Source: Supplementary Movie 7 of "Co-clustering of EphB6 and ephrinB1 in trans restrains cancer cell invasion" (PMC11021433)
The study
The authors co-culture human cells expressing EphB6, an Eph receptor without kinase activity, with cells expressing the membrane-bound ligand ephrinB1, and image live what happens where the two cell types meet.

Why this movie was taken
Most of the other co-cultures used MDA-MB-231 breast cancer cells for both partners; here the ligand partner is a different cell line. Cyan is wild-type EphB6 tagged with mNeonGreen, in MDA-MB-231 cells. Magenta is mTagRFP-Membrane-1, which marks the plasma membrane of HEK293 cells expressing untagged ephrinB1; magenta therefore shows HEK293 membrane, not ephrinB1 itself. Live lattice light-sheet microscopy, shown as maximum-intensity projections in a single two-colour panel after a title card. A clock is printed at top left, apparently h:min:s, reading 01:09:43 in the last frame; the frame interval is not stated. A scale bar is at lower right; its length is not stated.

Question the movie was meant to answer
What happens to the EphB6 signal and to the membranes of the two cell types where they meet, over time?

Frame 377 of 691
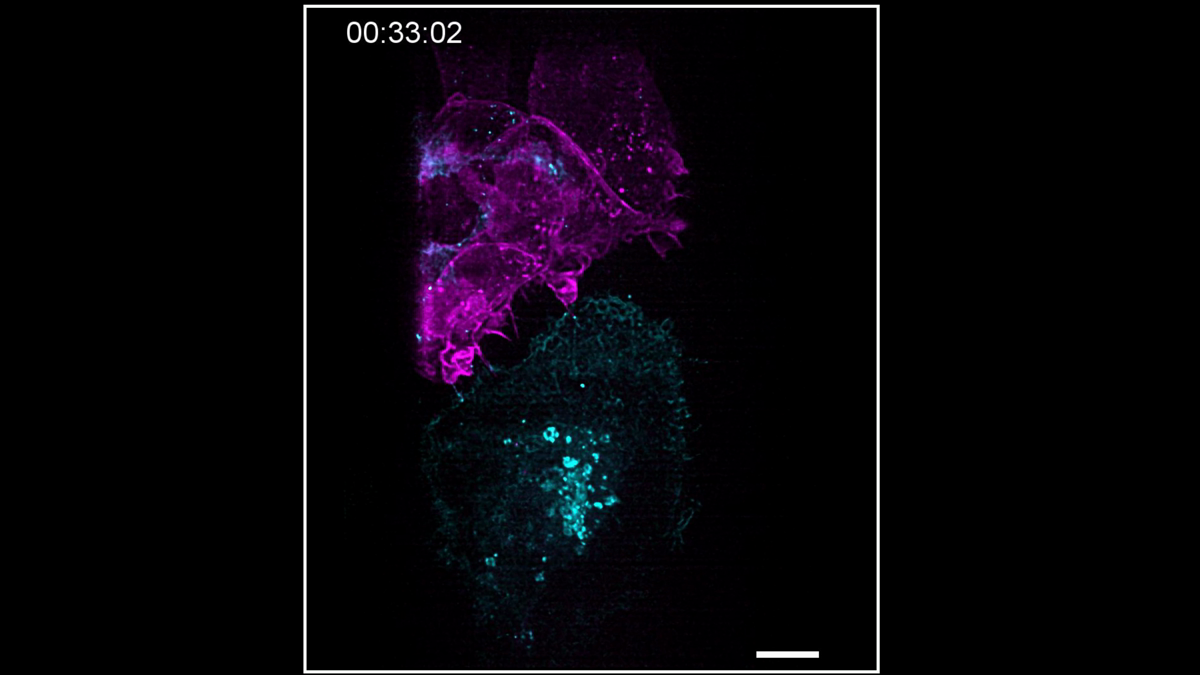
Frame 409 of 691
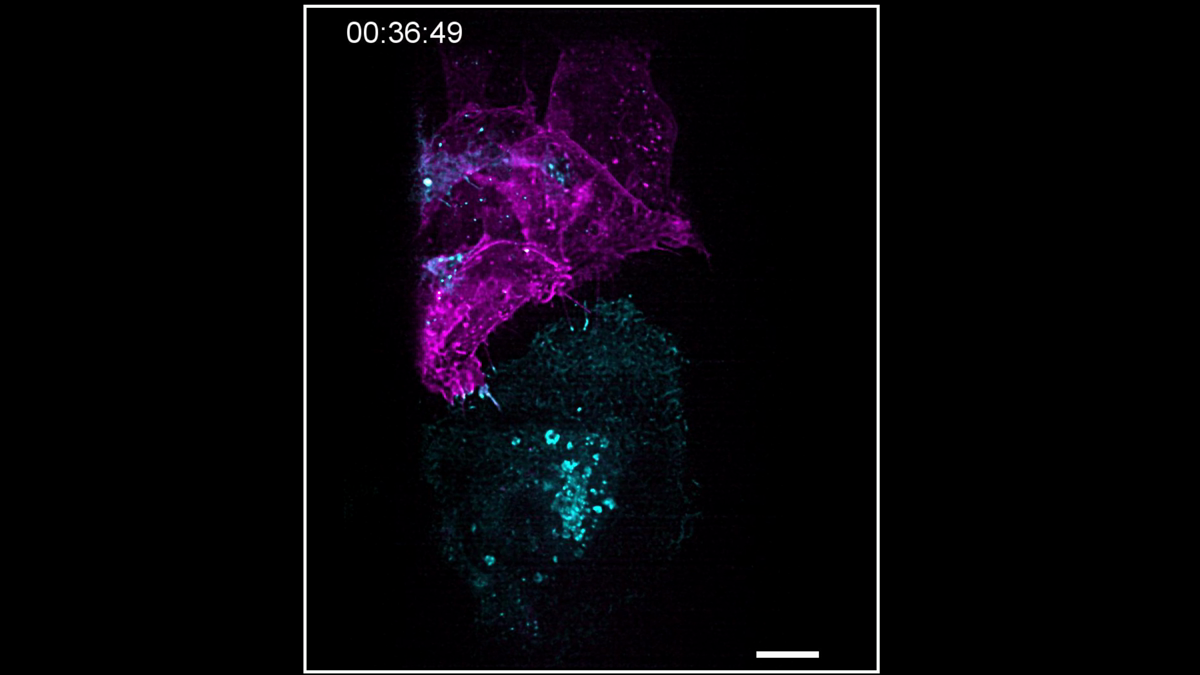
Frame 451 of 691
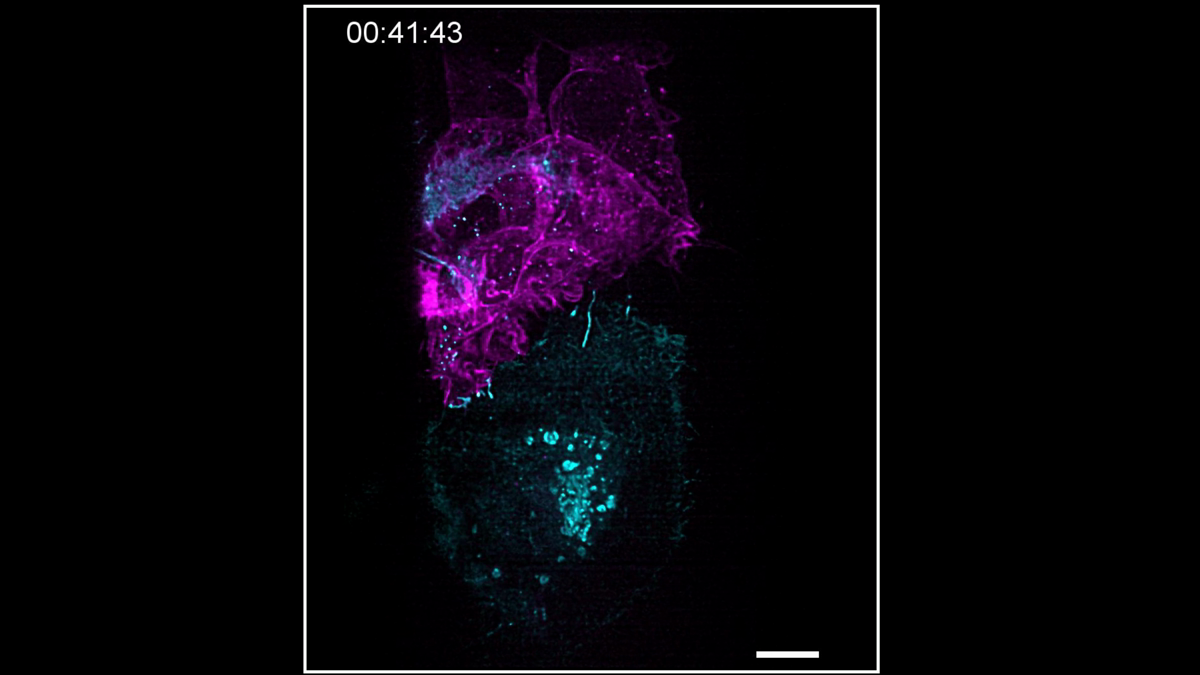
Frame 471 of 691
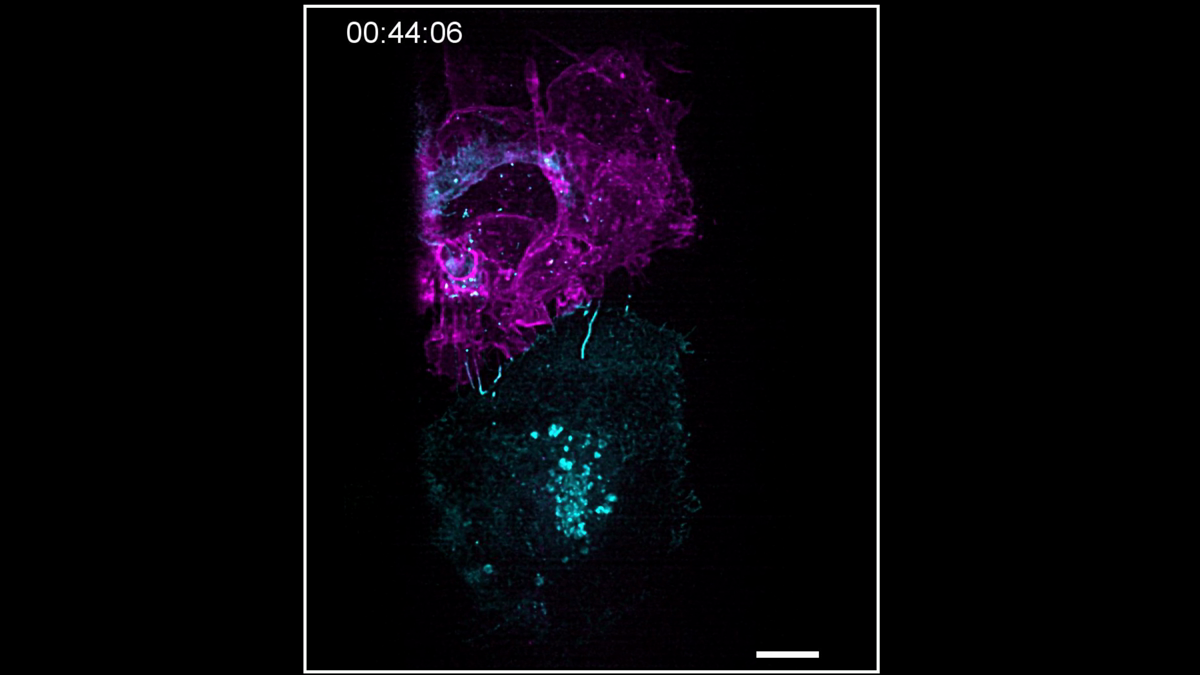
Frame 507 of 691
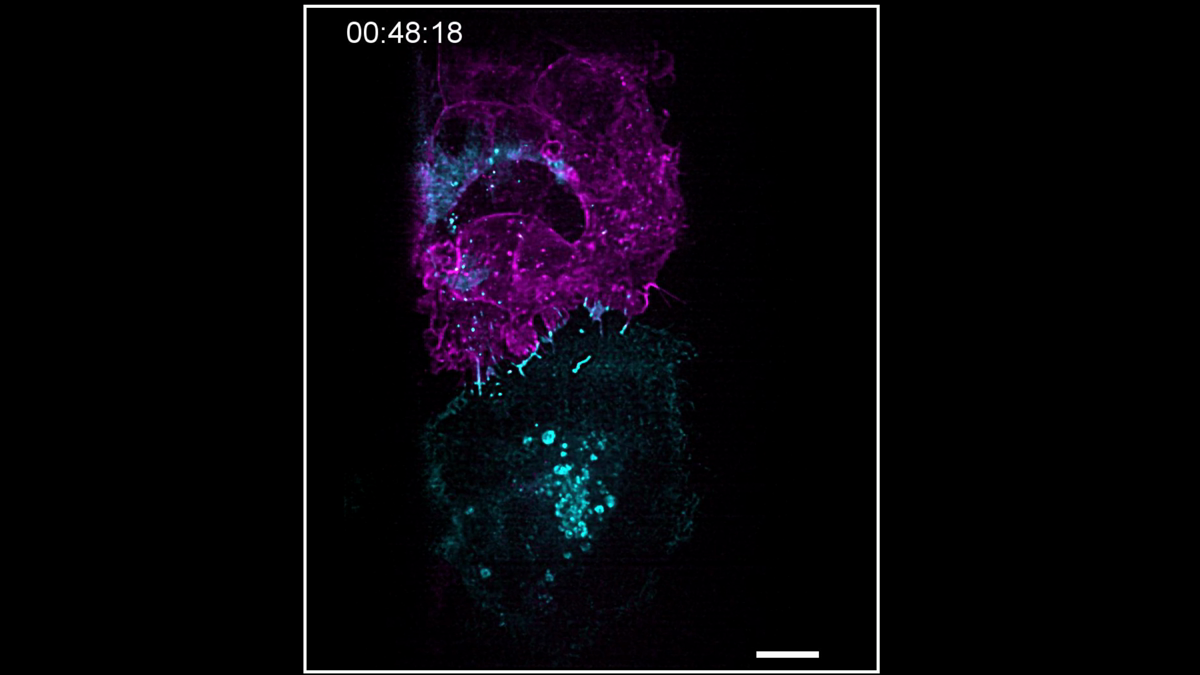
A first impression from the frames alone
An EphB6 tubule grows into the receptor cell although its HEK293 partner is not retracting to match. Frames: two short rods become a long pair. One is lost, and the inner end of the other keeps moving deeper into the MDA-MB-231 area (about 0.3 scale bar from 40:00 to 44:06), while HEK293 membrane at the outer end stays or comes closer. The rod is smooth, bright and slightly curved. Established knowledge: a tether drawn by a retracting partner should lengthen on the partner's side. Inference: a force from inside the receptor cell (actin flow, dynein or kinesin, stalled endocytosis) or an inserted ephrinB1-bearing filopodium lengthens it. For a receptor without kinase activity, an invagination that grows before it is cut would be an unusual route for trans-endocytosis.

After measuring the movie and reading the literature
EphB6 tubule drifts inward with nearby cell texture
In one cell, one thread of EphB6 receptor lengthened into the receptor cell at about the speed at which faint surface texture beside and ahead of it drifted inward, while its partner did not pull away, then broke free and shrank; backward flow of the receptor cell is the likeliest but untested cause.

What is missing comes first: actin, force and depth were not tested, and the case is one rod in one cell. No other movie gave a quantitative repeat (0 of 5 opened).

Where an ephrinB1-expressing HEK293 cell touches an EphB6-expressing MDA-MB-231 cell, a short EphB6 rod grows towards the middle of the receptor cell. The first reader's observation holds. The inner end moves inward at 3.90±0.09 px/min (scale bar 62 px), and the rod grows from about 18 to 55 px. The HEK293 edge facing it is flat and then advances. A dot outside the cell holds still. One correction: after about 44 min the rod slides without lengthening.

The best lead to a cause is the surrounding texture. During the same frames faint EphB6 signal moves inward in 4 of 4 lamellar windows, at 3.5-4.0 px/min beside and ahead of the rod but faster to its right, while regions outside the cell and around the nucleus show no such motion. The correlations are weak (0.08-0.30). A separate punctum travels at 3.5-3.9 px/min. Lamellar retrograde flow, with the outer end held by the partner, would lengthen the rod from the receptor side. I put this at about 65%.

Several measurements go against a simple conveyor. Of 23 linked track segments, 21 go inward, but only 10 at 3-5 px/min; 8 are slower, 3 faster, 2 outward. The companion rod moved at 1.98 px/min. The rod's tip sped up from 3.25 to 4.83 px/min as HEK293 advanced, and stalled for about 1.4 min after release. A push from the partner may therefore contribute.

At about 46.6-47.1 min the outer connection is lost; the piece shrinks from 54 px to 8-9 px and resumes inward travel. Whether this is scission of an engulfed protrusion or relaxation of a surface strand cannot be told in projection, and magenta inside the rod is not distinguishable from thin control objects.

The source paper already reports these tubules, the engulfment model and slow bulk internalisation; I found no flow or growth measurement there, though I viewed only Fig. 3 as an image. Cargo riding retrograde flow is established, nearest opened case HPV-16 on HeLa protrusions, and EphB2/ephrinB1 trogocytosis is known to use Rac-driven actin. What remains new is one measured example. Movie 5 is only suggestive. An actin label, full volumes and acute inhibition of flow would decide it.

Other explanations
1. HEK retraction draws the tether (5%): edge near the rod is flat, then advances. Early retreat in a wider window could help the first minutes.
2. Push from HEK: filopodial growth or the advancing edge (20%; more as a contribution to the late phase). For: tip goes from 3.25 to 4.83 px/min as HEK advances, then stalls on release; fine magenta filaments enter the cyan area. Against: a detached fragment and a free punctum still travel at 3.5-3.9 px/min.
3. Microtubule motors (5-10%): the shared speed argues against; one deeper punctum moved at 6.8±0.5 px/min, so later hand-over is possible.
4. Stalled endocytosis pulling alone (<5%): does not predict matching texture.
5. Drift or repeated frames (<3%): static dot, perinuclear control, no repeats in frame differences.
6. Rod lies on the cell surface, not inside (about 30%, compatible with flow): projection cannot decide. Tilt alone does not explain the texture.
HEK membrane in the rod is not shown: rod red/green 0.20-0.25 against thin perinuclear objects mostly 0.12-0.18 but reaching 0.24; chroma compression may contribute.

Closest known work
Nearest opened: PMC11021433 (source): same tubules and engulfment model; clustering is the stated driver, no flow measured in what I read.
Nearest opened for mechanism: PMC2518865: HPV-16 particles on HeLa protrusions move with actin retrograde flow (2.2±0.8 vs 2.5±0.9 µm/min), blocked by actin and myosin drugs; cites beads, retroviruses, EGF receptor. Differs: particles, not a tethered tubule, and tested causally.
PMC6781437 (opened by passages): EphB2/ephrinB1 trogocytosis uses Tiam2-Rac actin, Gulp1, dynamin; kinase-active receptor, no flow-drawn tubule in passages read.
Not opened, abstracts only: PMC5836524 (clathrin/Eps15R EphB2 trans-endocytosis), PMC6974566 and PMC8593688 (Listeria protrusions taken up through invaginations).
Left as new: one measured case of an EphB6 tubule lengthening at about the drift speed of adjacent texture, then detaching and shrinking.

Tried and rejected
Single-spot tracker: on the static dot it jumped to a neighbour and returned 2.50 px/min, discarded for the kymograph; a right-hand rod piece gave 1.86±0.25, a slow value that stands against a single speed. Texture windows after frame 491: left -1.0 to -0.5, right 2.25-3.0, far right 7.75-9.0, ahead 3.5-3.75; not used because contacts, and ahead of the rod the fragment itself, enter them. Red/green ratio: inconclusive. Movie 5 kymographs: no clean speed. My first draft said speed barely changed with the partner and on release; the phase fits and the stall contradict that and it is withdrawn.

